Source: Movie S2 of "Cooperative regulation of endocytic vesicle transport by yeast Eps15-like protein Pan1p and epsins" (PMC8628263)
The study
The authors remove the actin-binding domains of endocytic coat proteins in living budding yeast, singly and in combination, and film actin and endocytic vesicles to test what these domains do. The proteins are Pan1p (Eps15-like), Sla2p (Hip1R homolog) and Ent1p/Ent2p (epsins).

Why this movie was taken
To compare actin in three strains. Left: wild type. Center: pan1ΔABD sla2ΔTHATCH (label "sla2ΔTHA"), lacking the actin-binding domains of Pan1p and Sla2p. Right: pan1ΔABD ent1ΔACB ent2Δ, lacking those of Pan1p and Ent1p and the whole ENT2 gene. All express Abp140-3GFP (shown in grey), used to label actin cables, which are linear bundles of actin filaments; Abp140p is also reported to localize to actin patches. Widefield fluorescence, 100× objective; cells grown at 25 °C. The caption gives 1.5 s between frames; the printed clock runs from 0.0 to 65.0 s. No scale bar is visible in the supplied frames. Any arrowheads mark examples chosen by the authors.

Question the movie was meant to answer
How is Abp140-3GFP-labeled actin arranged, and how does it change over time, in each of the three strains?

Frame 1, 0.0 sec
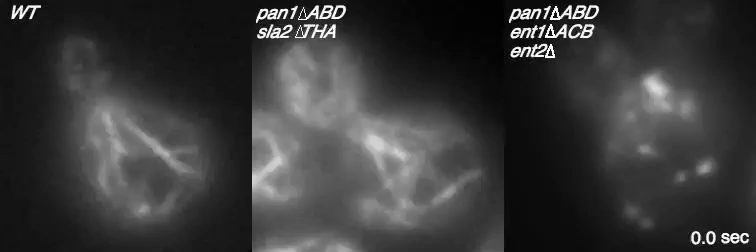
Budding yeast divides its filamentous actin between two systems. In other work, formins at the bud cortex and neck assemble cables, tropomyosin-coated bundles along which myosin V carries cargo to the bud; at endocytic sites, Arp2/3 builds short branched networks that push the membrane inward. Pan1p, Sla2p and the epsins Ent1p/Ent2p couple the coat to this branched actin, so that its assembly pulls in a vesicle. The experiment asks what becomes of the cell's actin when combinations of these links are lost, with Abp140-3GFP reporting mainly cables but potentially patches too.

The wild-type mother is polarized: long cables converge near the neck of its small bud and fan back through the cell body. The pan1ΔABD sla2ΔTHATCH cell also keeps cables in the mother, brightest where they meet near the neck, with more diffuse signal in the bud, so losing these two domains does not abolish cable assembly. In the pan1ΔABD ent1ΔACB ent2Δ cell, Abp140-3GFP instead marks several bright clumps, and no comparable cable array is evident. These clumps are probably actin accumulated at faulty endocytic sites, perhaps at the cables' expense, but one frame cannot exclude cables out of focus or probe drawn away from them.

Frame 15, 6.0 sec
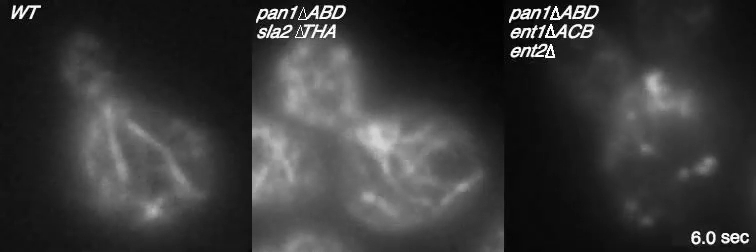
Cables in the wild-type and pan1ΔABD sla2ΔTHATCH cells are being remodelled within seconds, while the actin clumps in pan1ΔABD ent1ΔACB ent2Δ largely hold their places. In the wild-type mother, the fan of bundles resolves into two main cables still directed toward the neck, and the longer one bends along its length. The pan1ΔABD sla2ΔTHATCH mother reshuffles its mesh beneath a persistently bright neck-side focus, and its neighbour loses a thick cable within about 3 s. In other work, formins extend cables from the bud and neck, cofilin and its partners dismantle them, and myosins help move them; bundles swinging out of focus would look similar.

The triple mutant's clumps change outline but neither disperse nor sprout cables. Moving cables should sometimes cross the focal plane, so their continued absence makes a simple focus explanation less likely, though probe sequestration remains possible. Six seconds is too short to call the clumps abnormally long-lived, since normal patch actin can last longer.

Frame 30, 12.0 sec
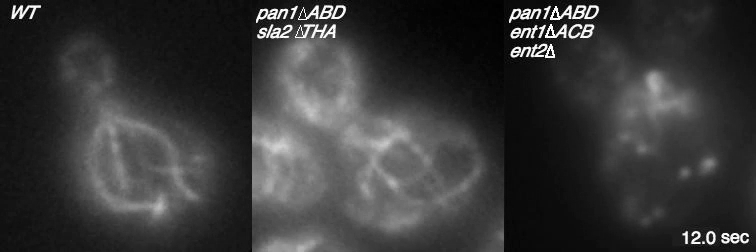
The cable network keeps reorganising in both cable-bearing strains. In the wild-type mother, a long bundle comes into view along the cortex, and by 12.0 s it runs from near the neck to a bright spot at the opposite end, while the opposite cable bows outward. This could be formin-driven extension, but a cable already there and swinging into focus would look the same, as no growing tip is seen.

In pan1ΔABD sla2ΔTHATCH, the neck-side focus opens within about 3 s into separate bundles that then fork and curve around dark areas, probably vacuoles. The focus I called persistent was therefore more likely a transient convergence of cables than a fixed actin mass.

The triple mutant's main clumps stay put and still sprout no cables; the largest shifts its outline, and a double spot at one side draws together into one. Two small spots appear by about 9 s, one beside a mid-cell clump and one near the end of the mother away from the clumps, so new actin patches probably still assemble. Twelve seconds falls within a normal patch's actin lifetime in other work (13 ± 3 s, PMC4775215), so it is too early to call the older clumps stalled, though their size and immobility fit actin that is not productively coupled to internalization.

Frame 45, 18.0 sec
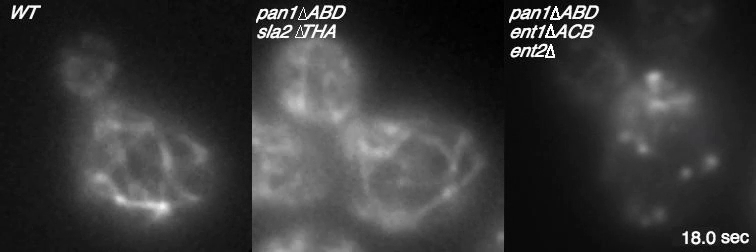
Cable turnover now breaks up arrays that looked continuous. In the wild-type mother, the cortical cable that ran from near the neck to the opposite end loses its neck-side stretch by about 15 s, while its distal part stays and brightens. By 18.0 s the bright convergence at the neck has given way to a looser mesh. Cofilin-driven severing, with the remnant bundling or moving into focus, could explain this; tilting of the whole cable is the alternative.

In pan1ΔABD sla2ΔTHATCH, the neck-side bundle swings and then curves, and the mother's inner crossing cables clear, leaving cables around a large dark area, probably a vacuole. The bud's actin also rearranges between frames, so fast remodelling survives loss of these two domains.

The triple mutant's largest clump rearranges into a compact spot and a bar, but its main clumps persist in place. Already present at the start, they have now lasted at least 18 s, beyond the roughly 10–15 s typical of wild-type patch actin in other work, which strengthens the case for stalled endocytic actin.

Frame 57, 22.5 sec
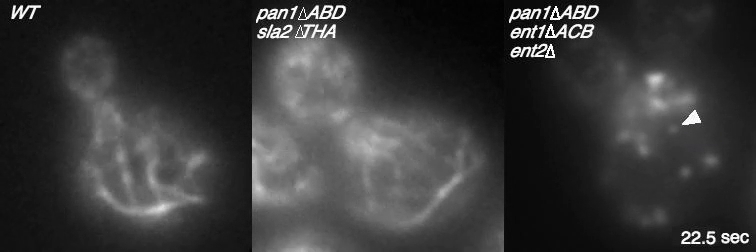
Wild-type cables regroup toward the far cortex without restoring the lost link to the neck. In the mother, the distal remnant of the broken cortical cable smooths into an even arc by 19.5 s, but a gap still separates it from the neck at 22.5 s, while several separate bundles run from the neck side toward it. The gap has now lasted several seconds, so cofilin-driven severing of that stretch remains possible, as does its staying out of focus; the new bundles could have grown from the neck or swung into view.

The pan1ΔABD sla2ΔTHATCH mother builds a bright neck-side focus at 19.5 s that opens into bundles by 21.0 s, supporting transient cable convergence. Its far cortical bundle becomes a longer, smoother arc, while one focus in the bud fades.

In the triple mutant, a faint, compact spot becomes clear by 19.5 s beside the largest clump, at the arrowhead, and stays put through 22.5 s. It is probably a newly assembling actin patch, suggesting that initiation continues while the older clumps persist, but inward movement is not yet visible.

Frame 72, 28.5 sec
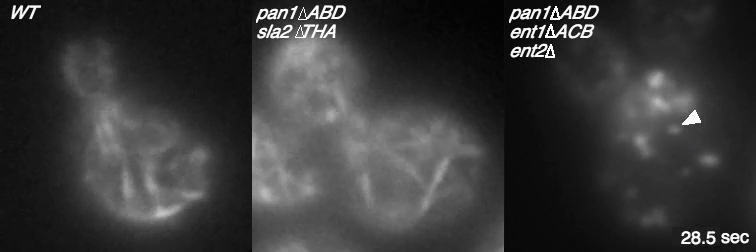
Cables in the two cable-bearing strains keep regrouping, while the triple mutant's small patches begin to differ from its larger clumps. In the wild-type mother, the cortical arc holds until about 25.5 s, then fades from its neck-side end, so that by 28.5 s only its distal segment is still bright, with two close, parallel bundles pointing toward it. The arc shortens in one direction and the lost stretch does not return here, which fits disassembly of that end at least as well as tilting out of focus.

In pan1ΔABD sla2ΔTHATCH, the neck-side focus disperses into bundles that change orientation almost every frame. The far cortical arc shortens to a straight rod, and by 28.5 s a bundle lies at the bud neck, so cables probably still link bud and mother.

In the triple mutant, the arrowhead spot brightens and slightly elongates but, about 9 s after appearing, shows no clear inward movement. This fits actin assembling without productive coupling, although inward movement along the viewing axis would be missed. A compact spot present since the start fades to about a third, a new faint one appears in the part of the mother away from the clumps, and two mid-cell spots join into a bar. Individual patches therefore still turn over slowly while the large clumps persist at 28.5 s.

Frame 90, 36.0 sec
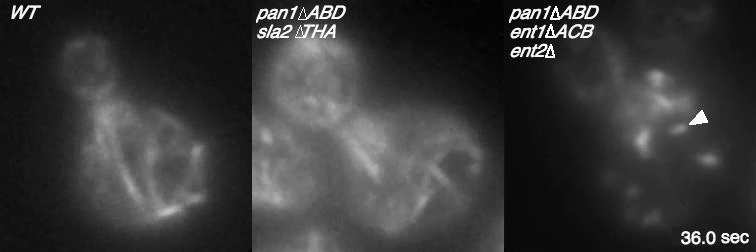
The triple mutant's newer actin patch now grows lengthwise rather than disassembling. The spot at the arrowhead, which the movie's legend calls an actin tail, stretches into a short rod by about 31.5 s and is near its brightest at 36.0 s. That is some 16 s after it became clear, at or just past the wild-type patch lifetime in other work (13 ± 3 s, PMC4775215). As it lengthens it also shifts by about half its own width away from the mid-cell clump, its far end advancing more. This probably reflects Arp2/3-driven assembly continuing without efficiently pulling in the membrane, though the cell edge is too faint to tell whether the rod extends inward. The compact spot that was fading has gone by about 31.5 s, while the main older clumps persist and partly become bar-like, still without a cable array.

Wild-type cables converge: the two parallel bundles lean toward the far cortical cable, then one fades while the other lengthens to reach it. In pan1ΔABD sla2ΔTHATCH, cables line up across the bud toward the neck by 33.0 s, then give way to diffuse signal and spots as a thick bundle appears on the mother side by 36.0 s. Growth, rebundling or refocusing could each contribute.

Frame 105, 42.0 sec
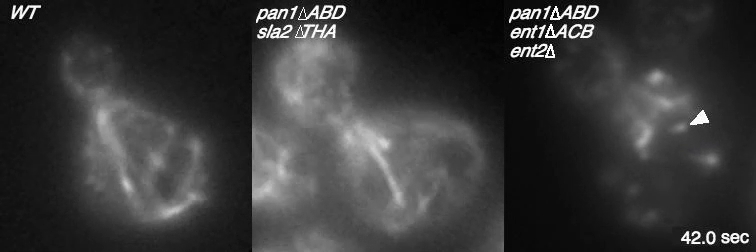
The newer actin patch in the triple mutant stops growing and perhaps begins net disassembly. Its rod at the arrowhead peaks at about 36–37.5 s, then loses roughly a fifth of its length and total signal by 42.0 s, while its peak brightness barely changes and it makes no clear inward movement. It is still present about 22 s after it became clear. Assembly and disassembly are probably close to balance without productive internalization, although tilting or defocus could contribute. The older mid-cell clump bends into a bar and then a hook, still without a cable array.

The wild-type mother strengthens its polarized array: the neck-side cable brightens and approaches the far cortical cable, making a nearly continuous track around the cell. In pan1ΔABD sla2ΔTHATCH, paired bundles merge below the neck, then one long cable reaches deep into the mother as the distal crossing cables fade. Between 40.5 and 42.0 s its tip advances by about a fifth of the mother's length. For a mother of typical size that is within the formin-driven extension rates reported in other work, about 0.3–1 µm/s (PMC4480850), so rapid growth from the neck is possible, as are sliding and refocusing.

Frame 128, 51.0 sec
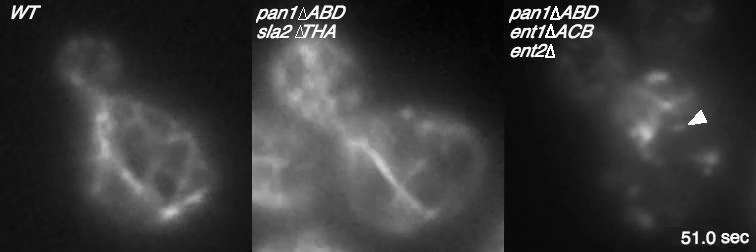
Cables in the pan1ΔABD sla2ΔTHATCH mother now settle into one dominant track from the neck to the opposite end, so without these two domains the cell can still hold a long cable for at least 9 s. The track's distal end nears a short separate segment, and by 51.0 s the two look continuous, which suggests joining or realignment of existing bundles rather than formin-driven growth alone. Around it, remodelling stays fast: a crossing cable forms an X by 49.5 s and then fades, while a cortical bundle appears by 45.0 s and breaks up by 51.0 s.

The wild-type mother keeps its neck-side and distal cables while the finer bundles between them rearrange.

In the triple mutant, the arrowhead patch keeps dimming in place, leaving a faint remnant about 31 s after it appeared. This supports slow disassembly without visible internalization, though focus may contribute. The large clumps persist, one hook condensing into a compact mass, so they are remodelled internally without clearing.

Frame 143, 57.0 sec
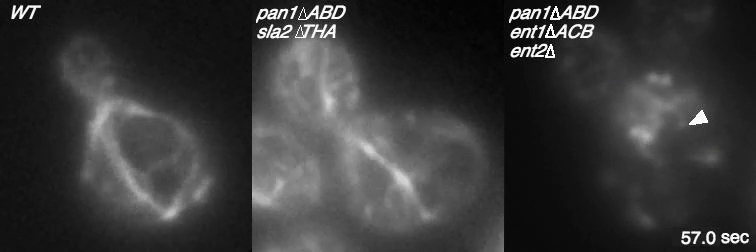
The newer actin patch in the triple mutant is nearly disassembled: its remnant at the arrowhead is close to background by 57.0 s, about 38 s after it became clear and without visible inward movement. That is nearly three times the wild-type patch lifetime in other work (13 ± 3 s, PMC4775215), so its actin probably turns over slowly without productive internalization; focus drift could hasten its disappearance. The older clumps still persist without a cable array, but they break up internally: the one that was brightest at the start and the compact mid-cell mass each split into adjoining spots.

In pan1ΔABD sla2ΔTHATCH, the mother's long cable bows by 54.0 s, then straightens by 57.0 s, suggesting a flexible bundle under changing forces, perhaps from myosins. Its two thickened stretches may be overlapping bundles. The bud's spots give way to linear cables, one ending in a bright focus near the neck, roughly in line with the mother's cable, so a bud-to-mother track remains plausible.

Wild-type cables consolidate along both sides of a dark area, probably the vacuole, meeting near the neck and at the opposite end as finer inner bundles fade.

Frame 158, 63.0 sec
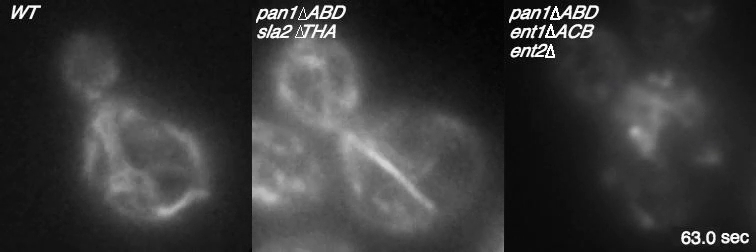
Wild-type cells take apart a major cable within seconds while keeping others. The mother's long neck-to-distal cable, continuous at 58.5 s, dims distally by 60.0 s, is broken into pieces at 61.5 s and gives way to a looser, looped mesh by 63.0 s. Cofilin-driven severing could do this, though buckling or tilting out of focus remains possible. Over the same seconds, the distal cortical bundle becomes longer and smoother, so the change is not a general loss of signal.

In pan1ΔABD sla2ΔTHATCH, the mother's cable straightens as its two thickened stretches even out by 60.0 s into one uniform rod, which supports overlapping bundles sliding or zipping together. Its dominant track has lasted about 20 s, while the bud's cables are again rearranged into spots and short bundles.

The triple mutant's actin is now concentrated in the mid-cell clump, part of which condenses into a bright spot, while the clump that was brightest at the start has fallen to less than half its starting contrast. Actin remains clustered at several of the original places after 63 s, still without a visible cable array. That fits actin renewed at uncoupled endocytic sites rather than one unchanging mass, although a shift in focus could also dim some clumps.

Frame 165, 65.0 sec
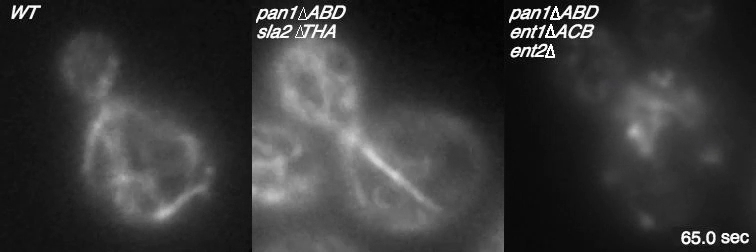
Cables in both cable-bearing strains still converge on the neck as the movie ends, while the triple mutant keeps only its actin clumps. In pan1ΔABD sla2ΔTHATCH, a bright focus gathers at the neck at 65.0 s, where bundles from the bud meet the mother's long cable. A slight dim gap separates the focus from that cable, so this supports a shared polarized track but does not prove one continuous bundle. The long cable has now lasted about 23 s, and a thinner neck-side cable fades and returns within 2 s, more likely by refocusing than by disassembly and regrowth.

In the wild type, a cable along one side of the mother sharpens from the neck, and the distal bundle persists as a segment on the opposite cortex brightens and dims.

The triple mutant's clumps barely change in these last seconds. Actin clusters have stayed at several places throughout the movie, but the one brightest at the start is now dim and smaller patches have come and gone. Slow actin turnover at uncoupled endocytic sites remains my best explanation, but Abp140-3GFP alone cannot show whether coat or membrane is there, or whether cables are truly lost.

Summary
Budding yeast shares actin between formin-built cables, which guide transport to the bud, and Arp2/3-built endocytic patches, whose force reaches the membrane through coat proteins. The wild-type mother keeps a neck-directed cable array for 65 s while rebuilding its parts: a cortical cable loses its neck-side stretch by 15 s and does not regain it, its distal remnant shortens from about 25.5 s, and another major cable breaks up between 60 and 63 s. The pan1ΔABD sla2ΔTHATCH cell also remodels cables within seconds, then holds one long neck-directed cable from about 42 s to the end. Severing, growth, sliding and refocusing cannot be fully separated here.

The pan1ΔABD ent1ΔACB ent2Δ cell instead holds its Abp140-3GFP signal in clumps. Several clusters stay in place throughout, but the one brightest at the start dims to less than half while a mid-cell one brightens, and smaller patches come and go over about 20–38 s. The patch at the arrowhead is clear by 19.5 s, peaks as a short rod at about 36–37.5 s and is near background by 57 s without visible inward movement. Probably its actin assembles without productively pulling in membrane.

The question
The movie answers this partly. Wild type has dynamic, neck-directed cables (0.0, 36.0, 51.0 s). The pan1ΔABD sla2ΔTHATCH cell has dynamic cables in mother and bud, converging on the neck at 65.0 s, so losing these two domains does not abolish cables. The pan1ΔABD ent1ΔACB ent2Δ cell has bright clumps and no visible cable array (0.0, 18.0 and 65.0 s), with slow patches such as the one at the arrowhead (36.0, 51.0 s). The contrast is clear, but it rests on essentially one cell per strain, in one focal plane. Abp140-3GFP alone cannot distinguish lost cables from probe drawn into clumps, or show that clumps are endocytic. In the paper's companion Movie S3, Abp140-3GFP spots in another triple-mutant cell often coincide with Pan1-mCherry (about 60%, against about 20% at displaced positions), which supports endocytic sites. That cell also shows a few linear bundles beside its clumps, so cables are probably not wholly absent from this strain.

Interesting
1. The triple mutant's clumps coincide with missing cables. Arp2/3 networks may be consuming actin that formins need. Low to moderate confidence, since probe sequestration could look the same. Phalloidin and tropomyosin staining would test for cables. CK-666, which in other work disassembles yeast Arp2/3 patches (PMC4775215), should restore cables if competition is the cause.

2. Several small patches in the triple mutant assemble or disassemble over about 20–38 s, against 13 ± 3 s for wild-type patch actin in other work (PMC4775215), while clusters last throughout. Clusters may be many sites continually renewing actin, with single sites still finishing slowly. Moderate confidence in the difference, low in the cause, because focus may contribute. FRAP of clumps, with coat and Abp1 markers in z-stacks, would separate renewal from stable filaments and reveal internalization.

3. The pan1ΔABD sla2ΔTHATCH mother's long cable lasts about 23 s while neighbouring bundles reorganise. Bundling or attachment at the neck may stabilise it. Low confidence, from one cable. Fast volumetric imaging across many cells of both strains, with fimbrin (Sac6) and tropomyosin markers, would show whether such cables are unusual.

